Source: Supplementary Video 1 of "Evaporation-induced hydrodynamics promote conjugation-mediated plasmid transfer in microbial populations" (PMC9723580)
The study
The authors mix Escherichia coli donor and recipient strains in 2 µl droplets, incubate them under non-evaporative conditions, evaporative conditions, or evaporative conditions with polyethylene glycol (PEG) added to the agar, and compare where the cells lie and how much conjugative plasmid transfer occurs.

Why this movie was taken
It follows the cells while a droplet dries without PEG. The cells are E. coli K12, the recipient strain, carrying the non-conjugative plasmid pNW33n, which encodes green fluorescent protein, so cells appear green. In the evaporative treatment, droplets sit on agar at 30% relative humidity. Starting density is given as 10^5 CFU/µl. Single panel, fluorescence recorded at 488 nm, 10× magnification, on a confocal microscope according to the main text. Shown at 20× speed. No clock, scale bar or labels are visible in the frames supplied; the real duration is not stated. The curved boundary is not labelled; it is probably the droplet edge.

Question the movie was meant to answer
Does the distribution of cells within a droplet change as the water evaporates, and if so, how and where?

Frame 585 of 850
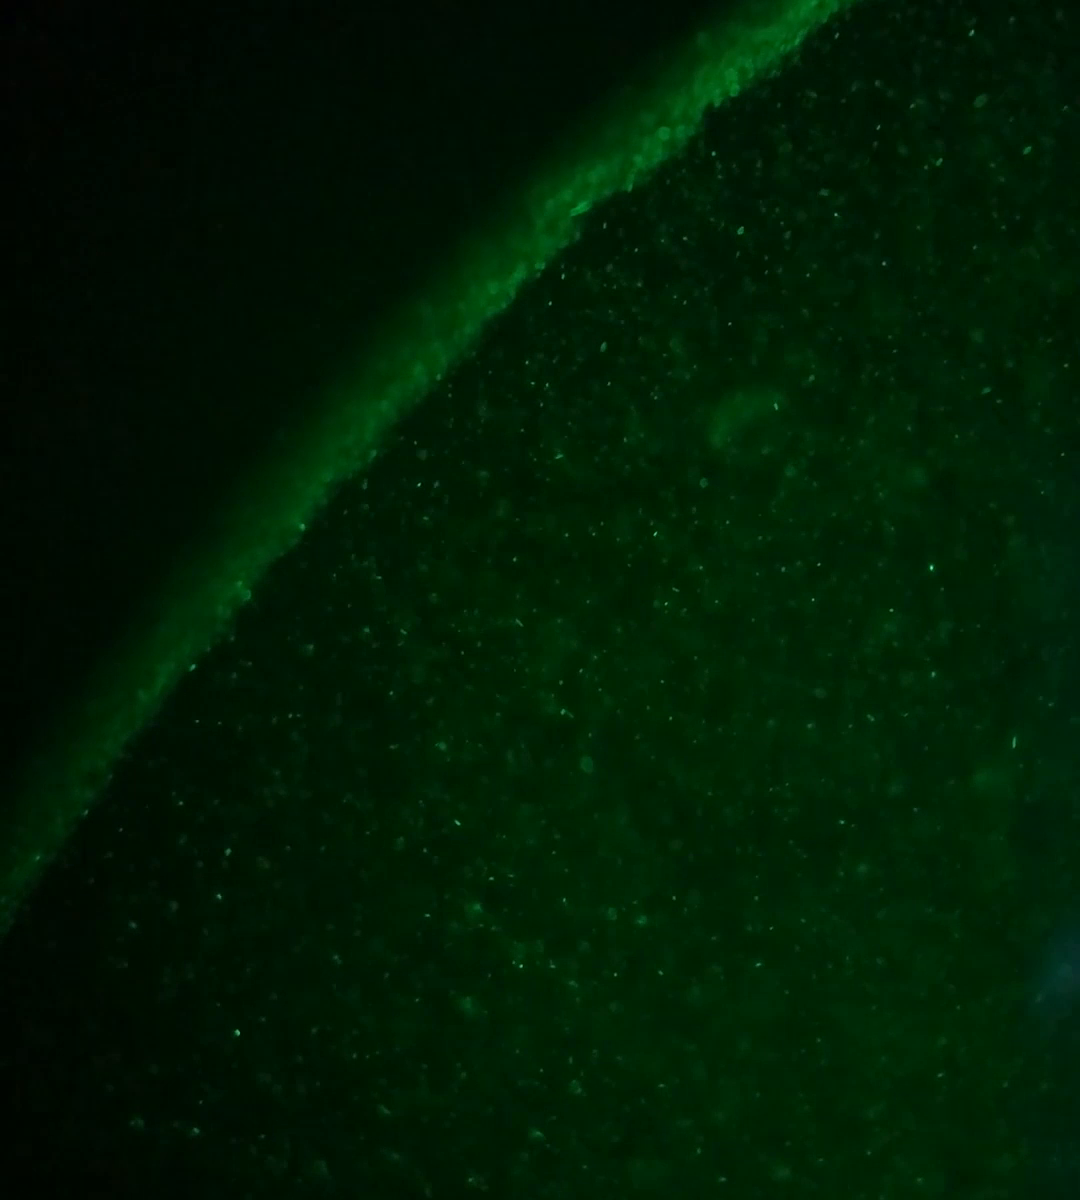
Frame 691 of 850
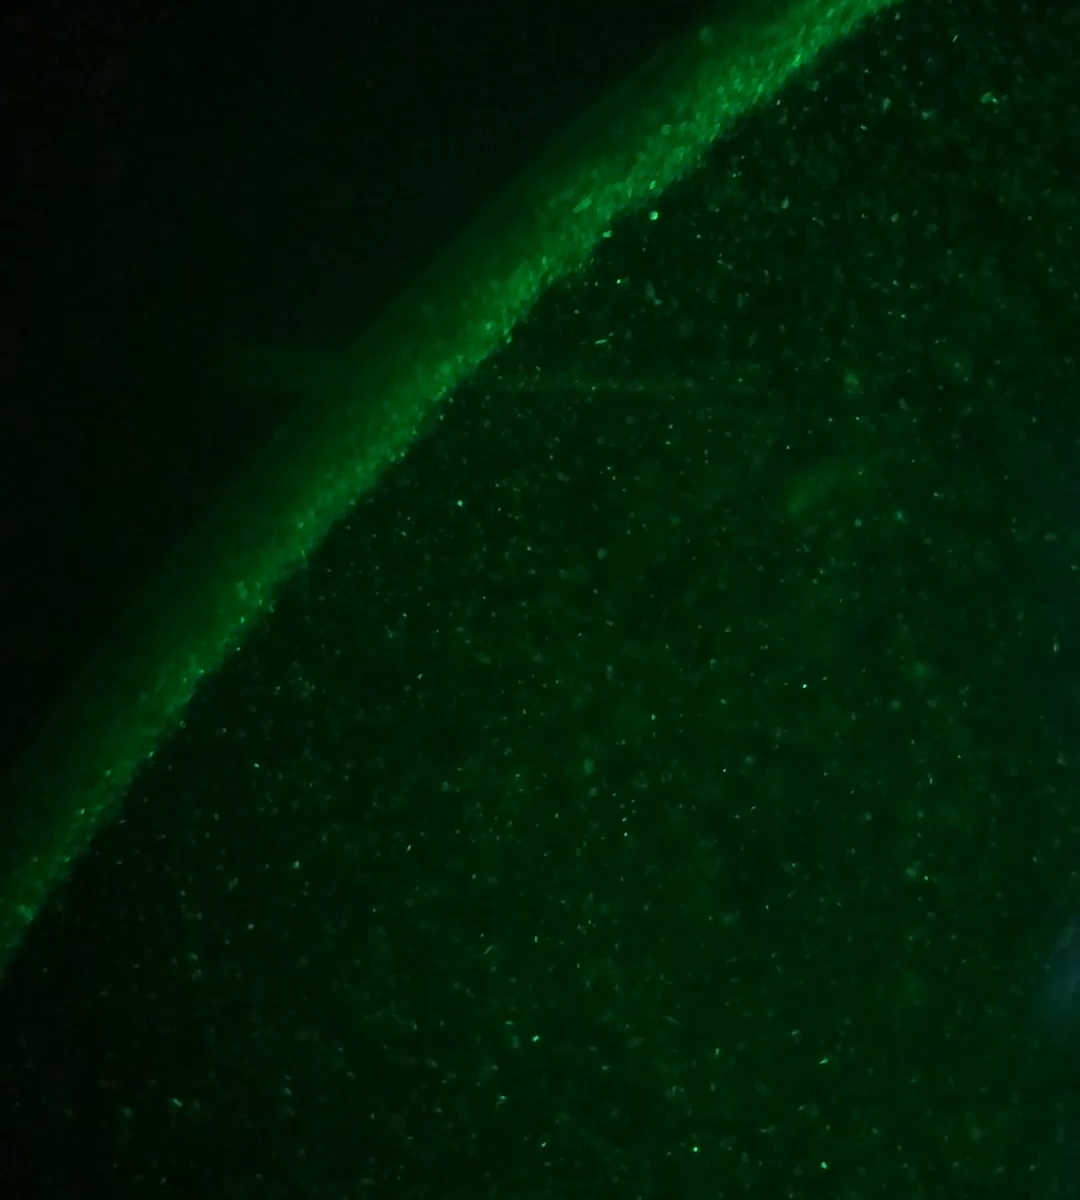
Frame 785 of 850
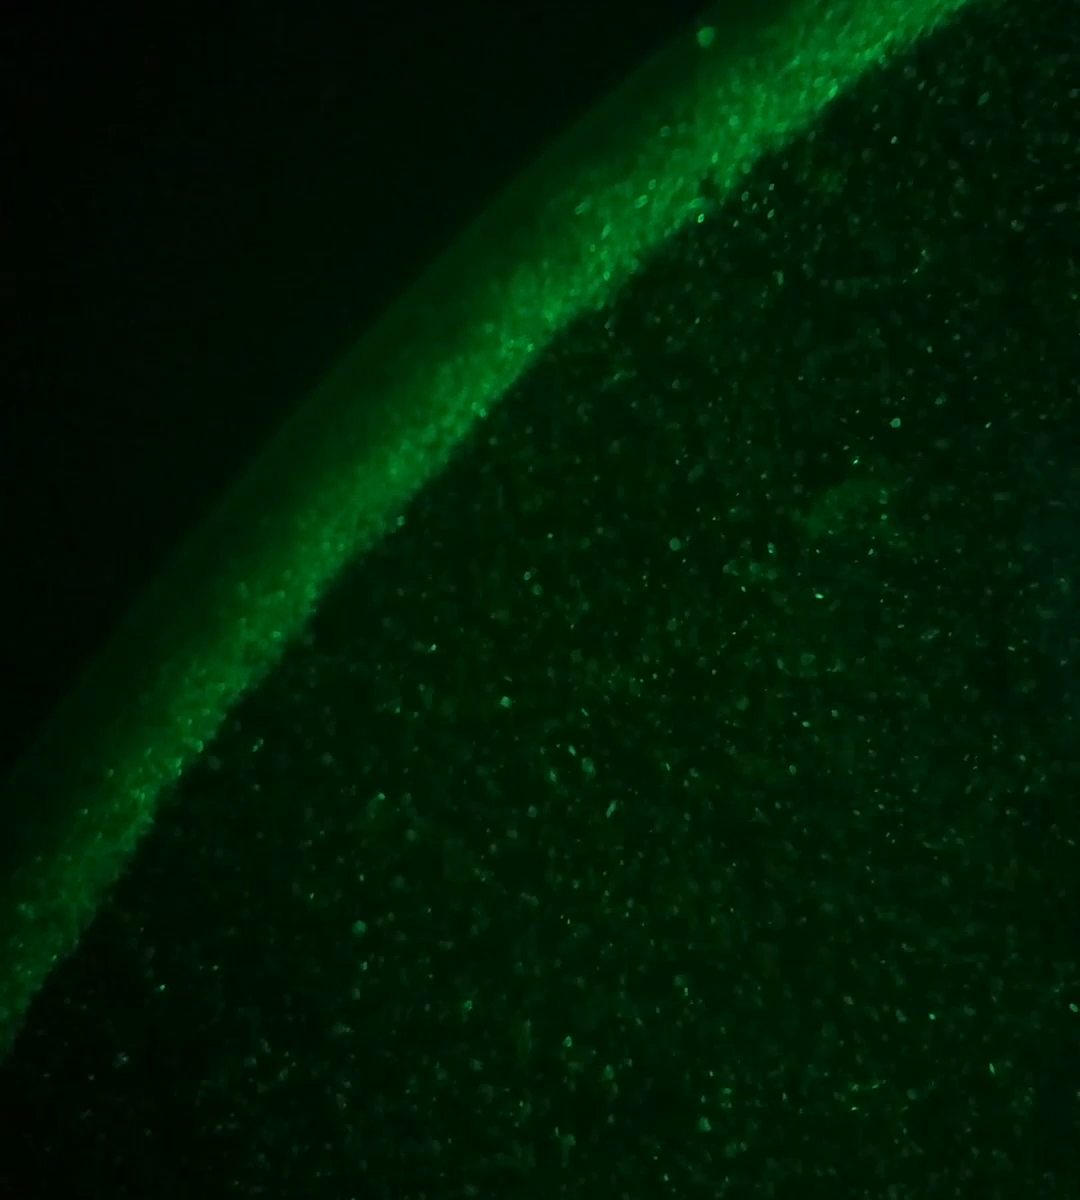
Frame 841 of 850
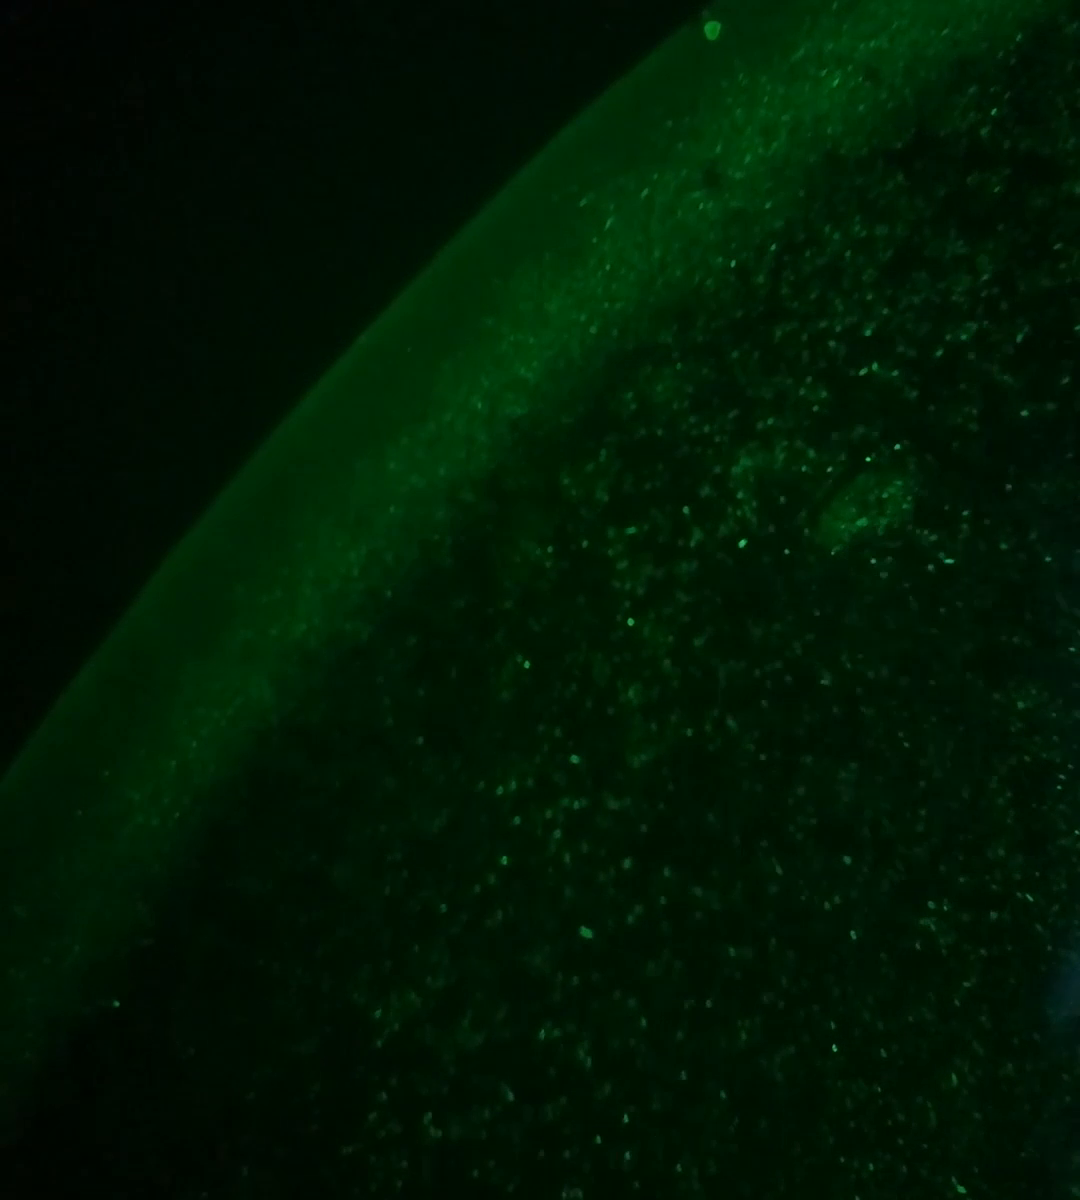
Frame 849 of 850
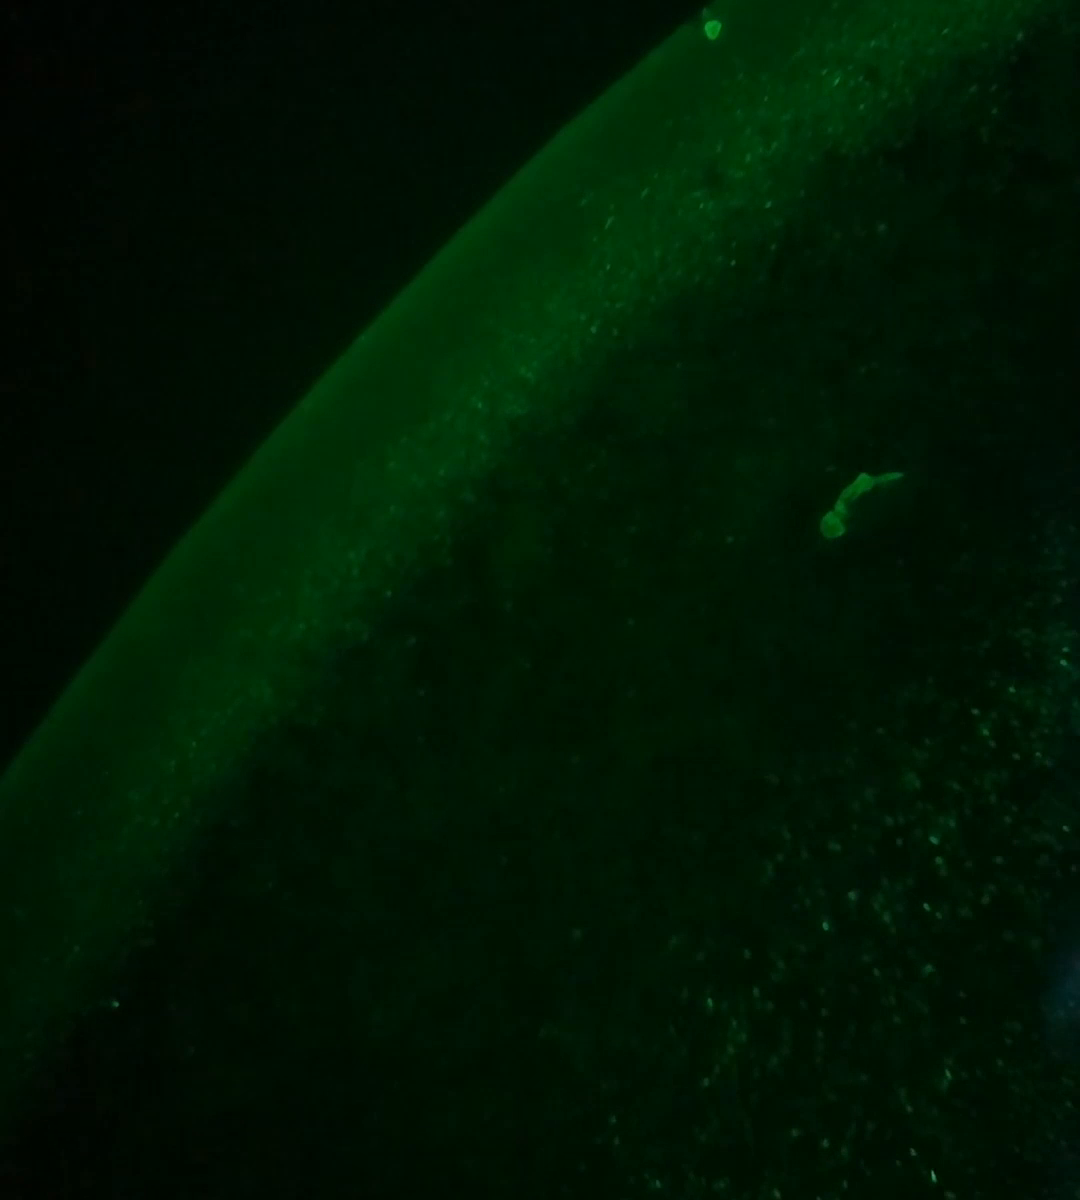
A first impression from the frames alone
A sharp front sweeps inward and nearly all cells behind it lose their fluorescence signal within a few frames. Seen: at 841 cells near one end of the rim have faded while others stay sharp. By 849 almost all resolved cells between deposit and deep interior are gone, with no gain in band width and little pile-up ahead of the front. Background: the ordered sweep is far faster than the slow whole-field dimming, so gradual bleaching does not explain it. Inference: when the film recedes past a cell, GFP may dim through dehydration or a pH or ionic change, the cell may lyse and lose GFP, or the loss of the water layer may change focus and scattering. If the change is physiological, the movie records the moment each cell desiccates, a single-cell clock of water loss.

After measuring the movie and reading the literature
Bacteria go dark as the last water leaves
In one drying droplet, an inward-moving front passes over glowing bacteria and 84 of 84 stationary spots followed in one zone lose at least half their visible light within ten frames, mostly without moving; the movie cannot say whether the cells or the optics changed.

The cause of this event cannot be tested with the movie: there is no rewetting, refocus stack, transmitted light or bead control, and there is one front in one droplet. What can be counted is the loss itself. As the droplet finishes drying, bacteria go dark in order from the rim inward. Of 84 spots that were stationary in a zone inside the deposit at frame 839, 84 had lost at least half their light by 849, and 77 more than 70%. In the deposit it was 269 of 282. In the same zone just before the front, 7 of 43 fell below half in four frames, so movement removes some spots anyway. The deep right interior is not reached by the last frame.

Only 84 of 151 spots in that zone were stationary. Linking all of them gave 144 tracks: 92 ended within 3 pixels of their start, 8 moved clearly inward and 11 outward. Small gains ahead of the front exist, but the summed signal falls strongly. Sweeping is not the main cause.

Focus was the strongest ordinary explanation, because the operator refocused at frame 827. That defocus kept 0.98 of the light within 25 pixels. Across the front, interior spots keep 0.28 and deposit spots 0.32, and the deposit pattern persists at one third contrast. Against this, the interior comparison does suggest some wider spreading, and the known defocus was milder. Exposure or stray light also changed, by about 13%, at 837-839, but a rim speck and the outer halo brightened while cells dimmed. My control ahead of the front was too unstable to use.

That the front is the last water film is inferred from its place and time, and from one clump that collapses into a streak as it arrives and then loses about half its light. Why light falls is open. I favour a surface optical change at about even odds; reversible dimming of the fluorescent protein is the main rival. Bursting is less likely: counts of living cells are unchanged at 24 hours, and images labelled post-evaporation are fluorescent, although Fig. S1A may predate the front.

The source paper does not mention it. The nearest paper, PMC6824842, films receding films over bacteria without mentioning fading in the passages read. The practical caution is that fluorescence counts made across the moment of drying can lose most cells. The single-cell water clock remains a hypothesis.

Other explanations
1. Reversible GFP dimming by water loss, pH or ions, about 25%. For: loss in place. Against: moist agar; fluorescent post-evaporation images. Untested. PMC6664058 links GFP loss to dehydration, but by ethanol denaturation. 
2. Lysis and GFP leakage, about 8%. For: leaked GFP could spread beyond 25 px. Against: no CFU loss at 24 h in Table S1 (regrowth could hide some); deposit pattern persists. 
3. Focus alone, about 8%. For: the operator refocused at 827, the focal plane was moving, and the interior regression slope rises with scale. Against: the known defocus conserves light (0.98) and the front does not (0.28); deposit stays patterned. The known defocus was milder, so a much larger one for interior cells is not strictly excluded. 
4. Swept or settled away, about 4% as the main cause. For: 67 of 151 spots were not stationary at 839, and small gains appear ahead of the front. Against: 84/84 stationary spots faded; only 8 of 144 tracked spots moved more than 5 px inward and 11 moved outward. 
5. Bleaching, exposure or encoding, about 5%. For: whole-field step at 837-839. Against: that step is about 13%; loss is ordered in space; speck and halo brighten.

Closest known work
Nearest: PMC6824842 (opened, passages): a liquid front a few µm thick recedes over attached bacteria, leaving microdroplets around cells and aggregates. Same: late thin-film front over cells. Different: glass-bottom plates, salt medium, Pseudomonas, 70 or 85% RH; no fluorescence loss mentioned in the passages read. Left as new: the in-place light loss at the front, and its size. 
PMC8501104 (opened, passages): fluorescent Salmonella droplets on glass imaged after drying; CFU falls; no fading front in the passages read. 
PMC6664058 (opened, passages): GFP loss on ethanol dehydration during embedding. 
PMC9723546 (abstract only): plasmid transfer in microscopic wetness. 
Nine searches found no report of fading at a drying front; the search covers titles and abstracts only.

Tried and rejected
First rim circle fit was wrong and redone. Speck size is uninformative as a focus control: it did not change at the known refocus. Zone mean intensity alone is ambiguous because of the 837-839 step. The ahead-of-front control failed: 14 then 8-9 spots, most lost by 849 while neighbours persisted, probably through movement. Fade profiles selected for vanishing were replaced by unselected counts. Interior regression was ambiguous. One empty run was repeated. No real-time speed is given because frame rate and scale are unknown.

